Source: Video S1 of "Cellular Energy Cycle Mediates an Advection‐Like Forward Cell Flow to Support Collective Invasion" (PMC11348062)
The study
The authors use cultured cancer cells, tumour spheroids and organoids in 3D collagen, and computer modelling to ask how cell cycle, cellular energy and migration are related.

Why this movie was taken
It is part of the single-cell description of cellular energy over time. MDA-MB-231 human breast cancer cells, in glass-bottom microplates, express PercevalHR (a ratiometric ATP/ADP sensor) and pHRed (a pH sensor used to correct PercevalHR for pH). No drug treatment is mentioned for this movie. Left panel: normalised ATP/ADP ratio as a colour map; the colour bar runs from 0.60 (black/purple, low) through orange to 1.10 (white, high). Right panel: the same field in greyscale, apparently transmitted light (not labelled). Confocal time-lapse, one image every 30 min; the printed clock runs from 0.0 to 47.5 h. Scale bar 25 µm.

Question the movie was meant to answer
Does the ATP/ADP ratio of a cell change over time between cell divisions, and if so, how?

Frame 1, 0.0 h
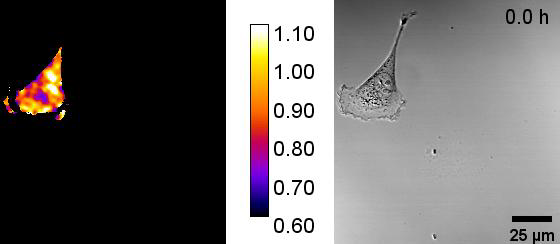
A single MDA-MB-231 breast cancer cell is in interphase and polarised as if to migrate: it spreads a broad, ruffled lamella on one side and trails a long, thin tail, still attached at its tip, on the other. An intact nucleus seems to lie near the base of the tail, with granular cytoplasm in front of it. One frame cannot show whether the cell is moving, or how long ago it last divided.

Glycolysis and mitochondrial respiration regenerate ATP from ADP, while actin turnover, myosin contraction, ion pumping and biosynthesis consume it. ATP and ADP compete for PercevalHR's binding site, so the pH-corrected signal reports the balance between supply and demand, not the amount of ATP. Following one cell between divisions tests whether that balance shifts as it grows and progresses through the cycle.

Here the ratio is intermediate to high, mostly about 0.85 to 1.05, with patches near 0.7 and others at or above 1.10. Nucleotides diffuse across a cell within seconds, so much of this patchiness is probably measurement noise or imperfect pH correction, though local differences around organelles are possible. The thin lamella and tail are largely missing from the ratio map, probably because they hold too little sensor, so the cell-body average is the safer baseline.

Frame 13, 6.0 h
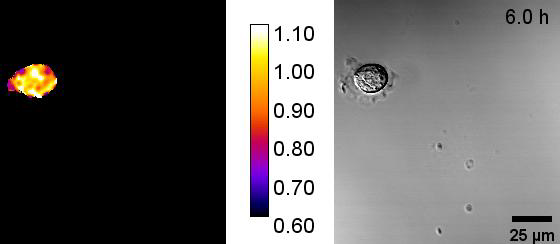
The cell gives up its spread, polarised form and rounds up, most likely to enter mitosis. Over the first four hours the lamella shrinks while the tail thickens and its tip extends, so the tail acts more like a second protrusion. By 5 h the cell is a narrow spindle, and within the next hour it has drawn in the tail and become a compact sphere ringed by remnants that resemble retraction fibres. In dividing cells generally, disassembly of focal adhesions, RhoA-driven cortical myosin and osmotic pressure produce such rounding. No chromosomes are resolved, so detachment or early death remains possible, although the preserved ATP/ADP ratio argues against energetic collapse.

The ratio stays mostly near 0.9 until 5 h, then reads about 0.95 to 1.10 in the sphere, a modest apparent rise that thicker geometry could contribute to. Correcting my first note, the high patch follows the nuclear region for hours, so it is not random noise, though uneven pH correction or cell thickness could still cause it.

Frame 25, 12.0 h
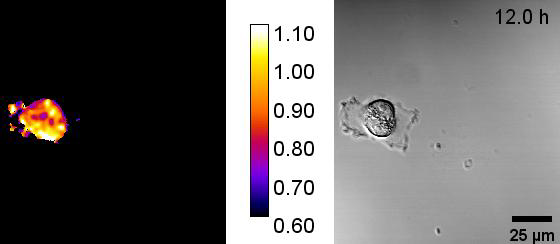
The cell divides, or at least begins to, which confirms that the earlier rounding was mitotic and not death; the authors' own label marks the sphere at 7.5 h as the first division. It is a smooth sphere from 6.5 to 7.5 h, and by 8 h it has elongated and pinched at the middle, with blebs at both poles. An actomyosin ring probably drives the furrow, and in other cells such polar blebs release cytoplasmic pressure. By 9 h two rounded daughters touch and already extend lamellae. From 10 h their boundary fades, and by 12 h there is one compact body between two lamellae. The daughters may overlap, or the furrow may have regressed to leave a binucleate cell; separation would decide.

The cell-average ratio peaks near 1.00 in the mitotic sphere (6.5 to 7.5 h), starts to fall as the furrow forms (0.98 at 8 h), and reaches 0.91 at 9 h and 0.88 at 9.5 h, then stays at 0.88 to 0.93. The daughters are still rounded at 9 h, so thickness alone explains the fall poorly. Resumed protein synthesis and actin-driven spreading may raise ATP demand, or supply may change; the ratio cannot distinguish these. In leukaemia cells ATP consumption drops in mitosis, yet ATP and ADP fall together and their ratio stays roughly stable (PMC7536222), so a mitotic peak is not universal.

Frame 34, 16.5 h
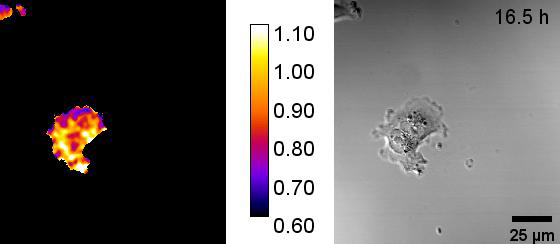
The post-mitotic cell, or closely joined pair of daughters, keeps re-adhering and spreading, and becomes motile again. The body stays thick and sharply rimmed at 13 h, stretches out by 15 h, then is shorter again at 15.5 to 16 h. Within the next half hour it flattens into a broad form with ruffled protrusions and a concave edge between two of them. It also shifts more than 20 µm net. Renewed integrin adhesion and Rac-driven actin assembly probably power this.

Whether division was completed stays open: two lobes at 13.5 h, a sharp line between two bodies at 15.5 to 16 h and two granular regions at 16.5 h suit overlapping daughters better, but a binucleate cell is not excluded. Another cell enters the edge of the field by 15.5 h; its origin is unknown.

The cell-average ratio stays low, at 0.88 to 0.93, with shifting patches and no clear trend, so the post-mitotic fall persists while the cell respreads and supply apparently keeps pace with demand. The margins read low on one side and high on the opposite one even as the cell turns, suggesting channel misalignment, so those rims should not be read as local energy differences.

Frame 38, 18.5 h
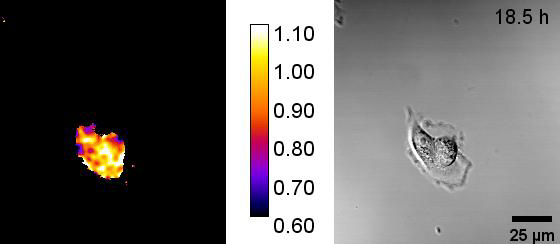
Two daughter cells now look more likely than one binucleate cell. From 17 h a deep cleft separates two granular bodies, and by 17.5 h each has a rounded, nucleus-like region and its own lamella, the two pointing away from each other. No clear gap opens, so abscission is not proven. Rac-driven actin polymerisation probably pushes out these opposed lamellae, while a residual midbody bridge or cell-cell adhesion could hold the pair together. They do not stay apart: by 18.5 h the bodies are pressed together, one drawn into a narrow tail, the other thick and rounded, which fits actomyosin contraction of daughters crawling against or over each other.

The ratio mostly stays near 0.9 to 1.0. The band above 1.10 at the junction at 17.5 h probably reflects overlap or channel misalignment. The pair reads slightly higher at 18.5 h, but it has also become more compact, and one frame does not make a trend.

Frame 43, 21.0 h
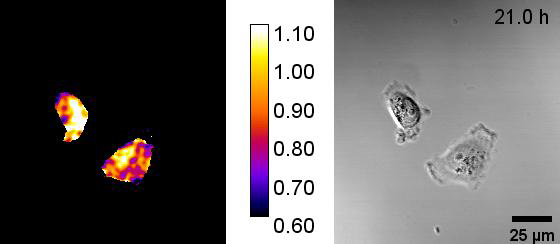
The two nucleated bodies separate into independent cells, which rules out a lasting binucleate cell. They still overlap at 19 h, but by 20 h they lie end to end, each with its own nucleus, and by 20.5 h opposed lamellae have pulled them apart to a thin, straight tether, gone by 21 h. Integrin-anchored actin protrusions probably supplied the traction. In many cultured cells abscission takes only a few hours, so a tether 12 h after furrowing may be an adhesive tail. Late abscission remains possible, because in human fibroblasts migrating daughters can pull a persistent bridge until it ruptures (PMC5823655). Tearing apart a cell with a regressed furrow is less likely, since binucleate cells in that study did not split this way. The tether was probably under tension: the smaller daughter's body moves about 10 µm away and compacts, leaving knobbly remnants at its rear, while the other stays put and spreads.

The ratio now differs between them, averaging about 0.96 in the compact daughter, with saturated patches, and 0.87 in the spread one. A smaller gap, 0.94 against 0.89, was already present at 20.5 h. Spreading may cost more ATP, but thickness and the one-sided high rim could exaggerate this, so it needs to persist.

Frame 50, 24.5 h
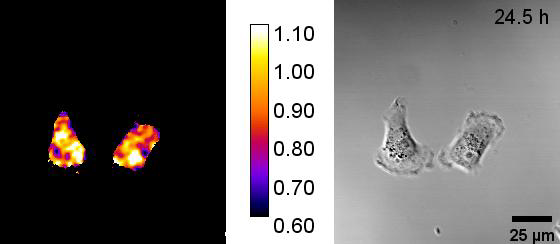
The daughters migrate as separate cells while the difference in ATP/ADP between them fades. The smaller one cycles between contraction and spreading: it is nearly spherical at 21.5 h, reaches its sister with a lamella by 22 h, is round again at 23 h with its lamella pointing away, then respreads into a teardrop with a broad front and tail. Retaining a lamella and respreading without dividing argue against mitosis; bursts of actomyosin contraction against Rac-driven protrusion are likelier. The turn after contact resembles contact inhibition of locomotion, but their lamellae come together again at about 24 h, so that is a guess. The sister stays spread and creeps about 10 µm.

The smaller daughter averages 0.96 to 0.98 until 23.5 h, including while spread at 22 and 22.5 h, against 0.89 to 0.91 in the sister, so thickness alone is insufficient. By 24 to 24.5 h the gap has shrunk to about 0.02 to 0.03, near 0.92 against 0.90. In the sister, high signal still follows the nucleus, while a persistent low spot lies by dark perinuclear granules, perhaps vesicles that exclude sensor.

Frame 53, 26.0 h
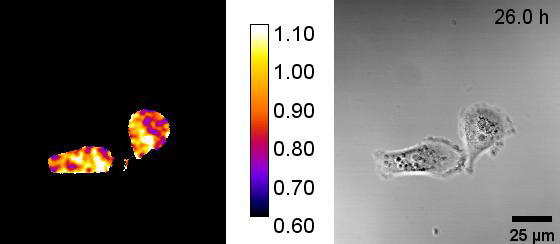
The two daughters repolarise, and one now follows the other. The teardrop-shaped daughter withdraws its tail while its broad lamella swings toward its sister: it is angled by 25 h, lies fully elongated along the new direction by 25.5 h and touches the sister's tail at 26 h. The sister, which earlier barely crept, loses its lamella facing that daughter by 25 h, keeps the one on the far side and moves about 10 µm away, dragging a pointed tail. Rac-driven actin assembly at one end and RhoA-myosin contraction at the other probably turn the cells. The sister's retreat fits contact inhibition, but its follower's approach does not, so chance turning remains possible.

The ratio gap reopens in the same direction: the follower, the smaller daughter that read higher before, averages 0.95 at 25 h and 0.98 at 25.5 h against about 0.92 in the sister, then falls back to 0.93 against 0.90 at 26 h. One daughter therefore tends to run higher, with fluctuations, rather than having differed only once. High signal over the nuclear region and low signal over the granules now recur in both cells, favouring an organelle- or optics-related pattern.

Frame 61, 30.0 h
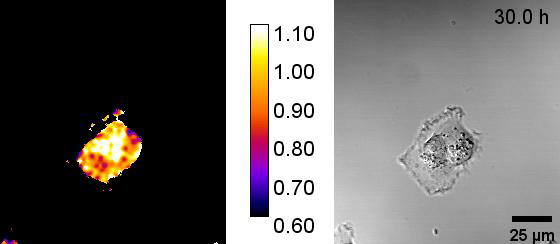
The follower keeps crawling after contact and passes its sister, so the pair overlaps again instead of parting. It touches her body by 26.5 h. By 27.5 h it lies along or beneath her, with a ruffled lamella beyond her far side and a long tail behind, so Rac-driven protrusion and rear contraction probably persist through contact. This weakens my earlier contact-inhibition guess. By 28.5 h two nuclei lie side by side with lamellae pointing in opposite directions. The follower's coarse dark granules now lie on the far side of the pair, so the cells have probably swapped sides. A deep cleft and one narrow, spindle-shaped cell at 29.5 h show that they have not fused, although by 30 h they are packed together again within a shared outline of lamellae.

The pair's average ratio fluctuates between about 0.93 and 0.97, highest when the cells are most compact and overlapped (27.5 and 30 h). Values above 1.10 cluster over the nuclei and the junction, where stacked cells may distort the reading. Even the troughs, about 0.93 at 26.5 and 28.5 h, lie above the 0.88 to 0.91 common in the first hours after division, so a slow rise may have begun. Neither cell rounds up for mitosis.

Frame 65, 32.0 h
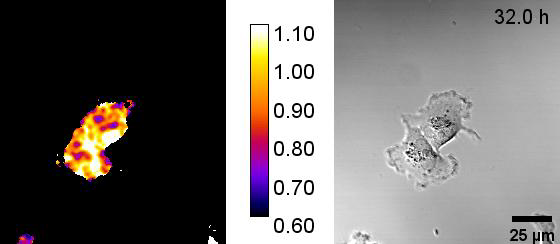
The two daughters appear to circle each other, then begin to part. The daughter with the darker perinuclear granules moves from one side of its sister, across the top by 30.5 to 31 h, to the opposite side by 31.5 h. Each cell extends a lamella in an opposite direction, so paired Rac-driven protrusion and residual adhesion could turn the pair, as happens in some confined cell doublets. With images 30 min apart, the cells could instead have slid over each other. By 31.5 h the bodies lie side by side, and by 32 h a deep cleft separates them while each spreads its own lamella. One also trails a thin, tail-like process, but contact remains.

The average ratio eases from 0.97 to 0.94 as the bodies overlap less, so stacking or compactness probably adds a little. It remains about 0.04 above the 0.90 typical of the first hours after division even when the cells are spread, which points to a slow recovery across interphase. Values above 1.10 persist along the junction and one outer edge, while spots near 0.7 fall over granular regions, supporting the optical or organelle explanation for those. About 24 h after furrowing, neither cell rounds up for mitosis.

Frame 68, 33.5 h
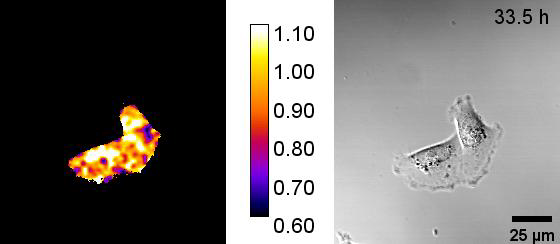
The daughters stop pulling in opposite directions and adopt a common front, but they do not fully part. By 32.5 h their bodies are separated, with only thin edges touching. By 33 h each has placed its body behind a broad lamella spreading to the same side, and the two lamellae form one ruffled sheet behind which the rear edges are smooth and curved. Rac-driven actin assembly probably pushes the shared front while contractile actomyosin bundles tighten the rears. The daughter that had the thin process shifts most, nearly 20 µm net, and by 33.5 h the pair forms a crescent. Adhesion or simple lamellar overlap could link them; no boundary is resolved within the thin sheet, but a sharp edge beside one body at 33.5 h and the distinct bodies argue against fusion.

With the bodies apart, the daughters can be read singly. The one with the darker granules averages 0.98 at 32.5 h and 1.00 at 33 h against about 0.955 in its sister, then both read about 0.94 to 0.95 at 33.5 h. Patches above 1.10 persist in each body while they are apart, so overlap cannot explain them all; they lie mainly over the thick, body-rich rear. The low spots still lie near granules. Spreading causes no lasting drop, and neither daughter rounds up.

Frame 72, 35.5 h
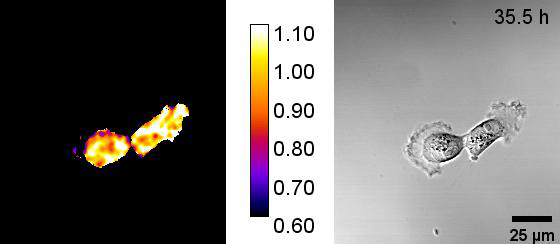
The daughters abandon their shared front, pack together, then polarise in opposite directions and pull almost apart. By 34 h their nucleated bodies press against each other beside a broad, one-sided lamella. That lamella still dominates at 34.5 h, but by 35 h protrusions extend to both sides of the pair, and by 35.5 h only a narrow neck joins two bodies with lamellae at their far ends. The common front was therefore temporary. Rac-driven actin assembly and integrin traction probably pull on the residual contact, though repolarisation away from it could also reflect contact inhibition. The granular patterns do not reliably tell the daughters apart during packing.

The pair averages about 0.98 from 34 to 35 h and 0.99 at 35.5 h, the highest sustained level since the first mitosis. At 35.5 h one daughter averages 1.02 and the other 0.96. Its thin lamella also exceeds 1.10, so thickness alone cannot explain high readings, although weak sensor signal there makes them uncertain. About 27 h after furrowing, both cells retain lamellae and neither shows mitotic rounding.

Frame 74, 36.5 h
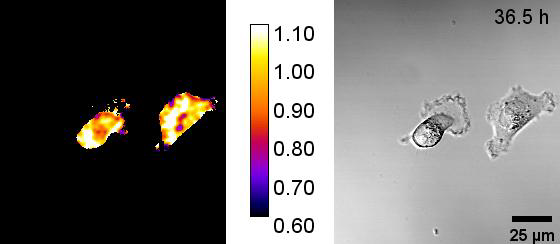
The daughters break contact completely, then stop running apart. By 36 h the neck between them is gone and their body centres lie about 50 µm apart, nearly twice the earlier distance. The higher-ratio daughter travels furthest, about 15 µm, and compacts behind its lamella, while its sister keeps a broad lamella facing away and a pointed tail toward the lost contact. Opposed traction probably ruptured a weak adhesion, and release of tension would help explain the sudden recoil-like step.

By 36.5 h the sister has reversed: its lamella now faces the other daughter, its rear is thick and rounded, and a small remnant marks the old front. Rac and RhoA activities have probably swapped ends, so any contact inhibition was brief. The other daughter flattens into a multi-protrusion form.

The ratio gap closes as the shapes swap. At 36 h the compact daughter averages 1.01 against 0.95 in the spread sister; at 36.5 h, with that daughter flattened and the sister compacted, both average about 0.98. Shape or thickness therefore probably contributes to this gap, although a real brief change in either cell would look the same. The sister's high patch is confined to its thick rear. Neither shows mitotic rounding.

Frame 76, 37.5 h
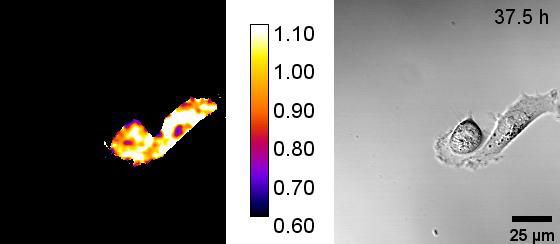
The daughters crawl back together and re-establish contact within an hour, so their separation was brief. The sister first flattens its thick rear into a multi-protrusion form at 37.0 h and advances toward the other daughter, which extends a lamella to meet it. By 37.5 h their bodies are only about 30 µm apart, down from nearly 60 µm, and most of that approach comes from the sister, which moves over 20 µm. Rac-driven protrusion and rear contraction probably power the approach; attraction between the cells is possible but unproven.

On contact, the sister's body contracts into a smooth dome beside a curved, ruffled lamella, while the other daughter stretches into a spindle. The lamellae overlap, so their ownership is unclear. Because a lamella remains, this compaction looks migratory, though the onset of mitosis cannot be excluded.

The ratio gap reopens: 0.98 against 0.96 at 37.0 h, then about 1.01 in the spindle-shaped daughter, with over 40% of its area saturated, against 0.96 in the domed sister at 37.5 h. Here the thicker-looking cell reads lower, so thickness does not explain this difference. The low spot stays with the granules.

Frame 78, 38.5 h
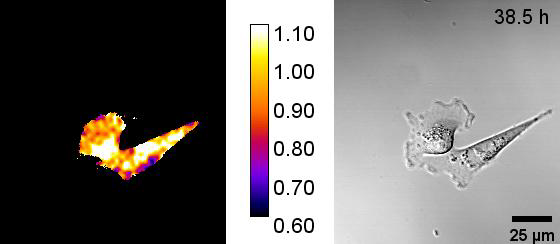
The daughters turn the encounter into a shared migration, with the spindle-shaped one reversing polarity to follow its sister. The sister moves first, about 17 µm in all, behind an expanding ruffled lamella that faces away from the contact. The spindle daughter stretches thin by 38 h while its far end stays attached. By 38.5 h that former front has narrowed into a pointed tail, its body has advanced over 20 µm, and a lamella beside the sister probably now leads it. Rac-driven protrusion likely moved to the contact side while RhoA-myosin contraction took over the old front, though overlap hides which cell owns the lower lamella.

The sister's dome relaxes behind its lamella, so the compaction was migratory, not mitotic onset.

The ratio gap narrows: the spindle daughter falls to a mix of about 0.95 to above 1.10, and the sister reads about 0.95 to 1.05, exceeding 1.10 mainly in her thick rear. The largely saturated reading at 37.5 h was therefore not sustained.

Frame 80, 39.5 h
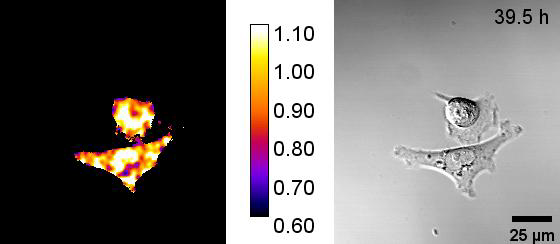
The daughters stop sharing a migration: the sister crawls off the other daughter, then compacts almost into a sphere. By 39.0 h she has moved about 10 µm behind a ruffled lamella, leaving fine threads at her rear. The disputed lower lamella stays with the other daughter, so it was hers and probably did lead her reversal. That daughter advances nearly 20 µm in the hour and flattens into a three-pointed form, probably pulled by competing Rac-driven, integrin-anchored protrusions.

By 39.5 h the sister is sharply rimmed, with one process reduced to a thin strand. About 31 h after furrowing this could be mitotic onset, but she retains a thin lamella toward the other daughter, and earlier domes like this relaxed. Cortical actomyosin contraction fits both; further rounding would decide.

Her whole-cell ratio barely changes as she rounds, from 0.95 to 0.96, although the thick body itself reads about 1.0. Near-rounding alone therefore does not bring the whole-cell rise seen in the first mitotic sphere. The other daughter also averages about 0.96 to 0.97, high over the nucleus and low near granules, so spreading brings no clear drop.

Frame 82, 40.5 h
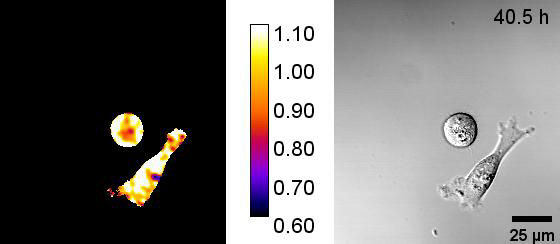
The sister now rounds up completely, most likely to enter mitosis, about 32 h after the first furrow. The near-sphere at 39.5 h was not yet this event: by 40.0 h she has respread into a teardrop with a ruffled lamella and a pointed tail, touching the other daughter. Within the next 30 min she withdraws both and becomes a smooth sphere about 20 µm across, free of contact. Adhesion disassembly, cortical myosin tension and osmotic pressure probably drive this, as proposed for the first rounding. Detachment remains possible until a furrow appears.

Her ratio rises from about 0.96 to 0.98 in the previous hour to 1.02, matching the first mitotic sphere. It is near or above 1.10 around the rim but about 0.85 to 0.95 in the centre. Such a radial gradient should dissipate quickly by diffusion, so optics, pH correction or organelle redistribution probably shape it.

The other daughter loses one of her three protrusions and becomes a spindle with lamellae at both ends. She rises too, from about 0.96 at 39.5 h to 1.01 at 40.0 and 40.5 h, while still spread. Rounding and thickness therefore cannot explain her rise; whether she is also approaching mitosis is not yet clear.

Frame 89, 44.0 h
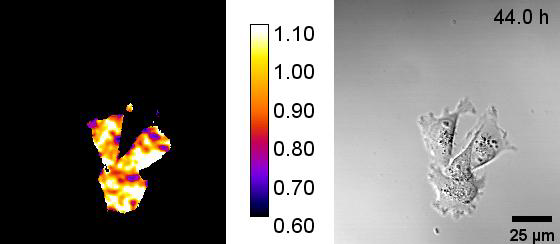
Both sisters enter mitosis within about an hour of each other and divide within about half an hour, roughly 34 h after the first furrow. The rounded sister pinches into two lobes joined by a narrow bridge at 42.0 h, which excludes simple detachment. The other sister pulls in a thin tail at 41.0 h, is a sphere at 41.5 and 42.0 h and has divided by 42.5 h, when four bodies lie in a chain; the authors label these as the two second divisions. In other lineages sister cycle durations correlate strongly (PMC12271079), so inherited growth state or regulators probably explain the near-synchrony. By 44.0 h the granddaughters have respread with ruffled lamellae but overlap in a branched cluster, so individual identities and completed abscission are uncertain.

The ratio peaks in each sister's own mitosis. The first averages 1.03 at 41.0 to 41.5 h and 0.99 as she furrows at 42.0 h. The second, already near 1.02 before rounding, climbs to 1.07 at 42.0 h while still a sphere, then drops to 1.05 after dividing and 1.02 at 43.0 h. This stagger argues against a field-wide artefact. By 44.0 h the cluster averages 0.96, repeating the first post-mitotic fall but less deeply. This favours a rise before mitosis and a partial reset afterward, although saturation hides the true peak and overlap blurs the fall.

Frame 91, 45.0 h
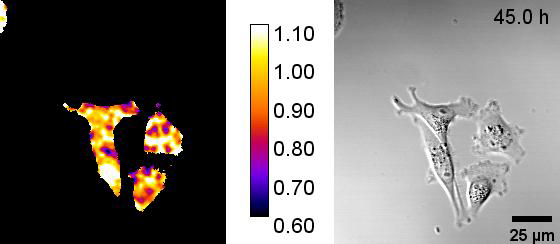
The second division round has produced four separate-bodied granddaughters, which now disperse. By 44.5 h four granular bodies are distinct, and by 45.0 h two have pulled clear of the main cluster. One has withdrawn the narrow process that reached back into the cluster at 44.5 h and now spreads lamellae around its edge. The other builds a ruffled lamella toward it and keeps its tail beside a neighbour's. The remaining two still overlap end to end, one with branched protrusions and the other a long spindle; the sharp line between them argues against fusion. Rac-driven protrusion and integrin traction probably power the dispersal, and abscission is probably complete for the two freed cells.

Their ratios can now be read without overlap: one is mostly 0.9 to 1.0, the other mixes values above 1.10 with spots near 0.7. The overlapping pair reads about 0.9 to 1.05, apart from a saturated rear patch. Stacking therefore does not explain all of the post-mitotic fall, though the granddaughters differ and show no further trend.

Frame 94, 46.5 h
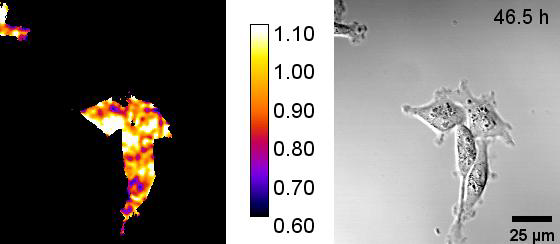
The granddaughters stop dispersing and regroup, so the scattering in my last note was brief. By 45.5 h the former spindle has drawn in its rear and crawled up beside the branched cell and the upper freed cell, and at 46.0 h all three share a ruffled edge facing outward. The middle cell, probably the branched one, keeps a long, taut tail anchored back beside the fourth cell. By 46.5 h its body has slid about 15 µm along that tail: lost adhesion at the front probably lets actomyosin tension pull it back, though active polarity reversal would look similar.

The fourth cell flips its lamella away from the group at 45.5 h and toward it at 46.0 h, then narrows alongside the middle cell. Rac activity probably switches ends quickly here, with no settled polarity.

The ratio stays mixed, mostly 0.9 to 1.05, with no group trend. The former spindle's saturated rear patch persists even as it spreads, whereas the fourth cell generally reads lower. None rounds up.

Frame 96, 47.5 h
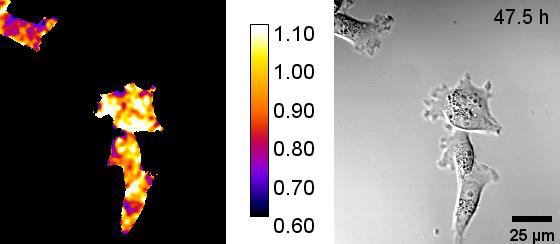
The granddaughters split into two pairs, the upper two packing together while the lower two pull away and then reconnect. By 47.0 h a gap spanned by fine threads, probably retraction fibres, separates the pairs, and the upper cells share a fan-shaped front with a smooth rear. By 47.5 h the upper cells form one compact, granular body ringed by ruffles. Overlap is likelier than fusion, since earlier packed cells came apart, but no boundary is visible. The middle cell reaches back to that body with a narrow process, and the lower pair spreads lamellae to opposite sides, again suggesting rapidly shifting Rac activity. The middle cell's long tail is no longer distinct.

The upper pair averages about 0.96 to 0.97 at both times and the lower 0.91 to 0.92, so the gap was there before the upper cells packed and stacking did not create it. The low granular spot persists. A spread neighbour at the field edge reads lower still, about 0.82 to 0.84, so baselines seem to differ between cells.

Over the movie, average ATP/ADP rises to about 1.00 in the first mitosis, falls to about 0.88 to 0.90 within two hours, climbs gradually to about 0.97 by 34 to 39 h, rises above 1.0 around the second mitoses and falls again to about 0.95. That supports cell-cycle-linked change, but this single lineage, with saturation and overlap, cannot establish a general pattern or its cause.

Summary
ATP/ADP reflects the balance between ATP regeneration, by glycolysis and respiration, and consumption by work such as actin turnover, myosin contraction and biosynthesis. One polarised MDA-MB-231 cell (0 h) withdrew its lamella and tail, rounded up by 6 h and furrowed by 8 h. The daughters respread, probably through integrin adhesion and Rac-driven actin assembly, but stayed overlapped or tethered until 21 h. They then repeatedly parted, met and reversed polarity: they formed a shared front at 33 to 33.5 h, separated fully at 36 h and rejoined by 37.5 h. A near-rounding at 39.5 h was temporary, but one sister rounded fully at 40.5 h and furrowed at 42 h; the other rounded by 41.5 h and had divided by 42.5 h. Four granddaughters spread, scattered and regrouped by 47.5 h. Through all this remodelling the lineage's average ratio stayed between about 0.87 and 1.04, so supply apparently kept pace with demand, with the peaks in mitosis.

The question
Yes, in this lineage. The average ratio is near 0.89 before the first rounding, 1.00 in the mitotic sphere (6.5 to 7.5 h), and 0.88 by 9.5 h. It then recovers slowly through interphase, by about 0.003 per hour with fluctuations: about 0.90 at 10 to 16 h, 0.92 at 20 to 24 h, 0.95 at 28 to 32 h and 0.97 at 34 to 39 h. It rises above 1.0 at 40 to 42.5 h and falls to about 0.95 by 44.5 to 47.5 h. So the ratio drops after division, climbs gradually, and rises sharply around mitosis. One sister had risen while still spread, a near-sphere at 39.5 h showed no whole-cell rise, and each sister fell around her own division; thickness or a field-wide artefact alone therefore explains this poorly. The evidence is one lineage with one complete interval. Saturation hides peaks, overlap blurs identities, no cell-cycle marker defines phases, nothing in the field controls for sensor drift, and imperfect pH correction could contribute. The second fall stopped higher than the first, which a slow drift could also produce.

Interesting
1. The sisters divided about half an hour apart, roughly 34 h after their mother, although their ratios often differed and the one reading lower at 35.5 to 36 h and 37.5 to 38 h rounded first. Inherited growth state or regulators may set timing more than momentary energy does; sister cycle durations correlate strongly in other lineages (PMC12271079). The synchrony is fairly certain, the cause is not. Compare many sister and unrelated pairs using FUCCI with PercevalHR.

2. The daughters stayed joined until about 21 h, some 12 h after furrowing. This could mean late abscission, perhaps by traction as in re-adhering fibroblasts (PMC5823655), or only adhesion. The delay is clear, the mechanism uncertain. Label tubulin, membrane and CEP55, or sever the tether by laser and measure recoil.

3. The sisters repeatedly rejoined and reversed polarity, so contact did not cause lasting repulsion. Weak contact inhibition, adhesion or chance could explain this. The behaviour is clear; attraction is a guess. Compare encounters with random-walk simulations, image Rac and RhoA biosensors, and perturb cell-cell adhesion.

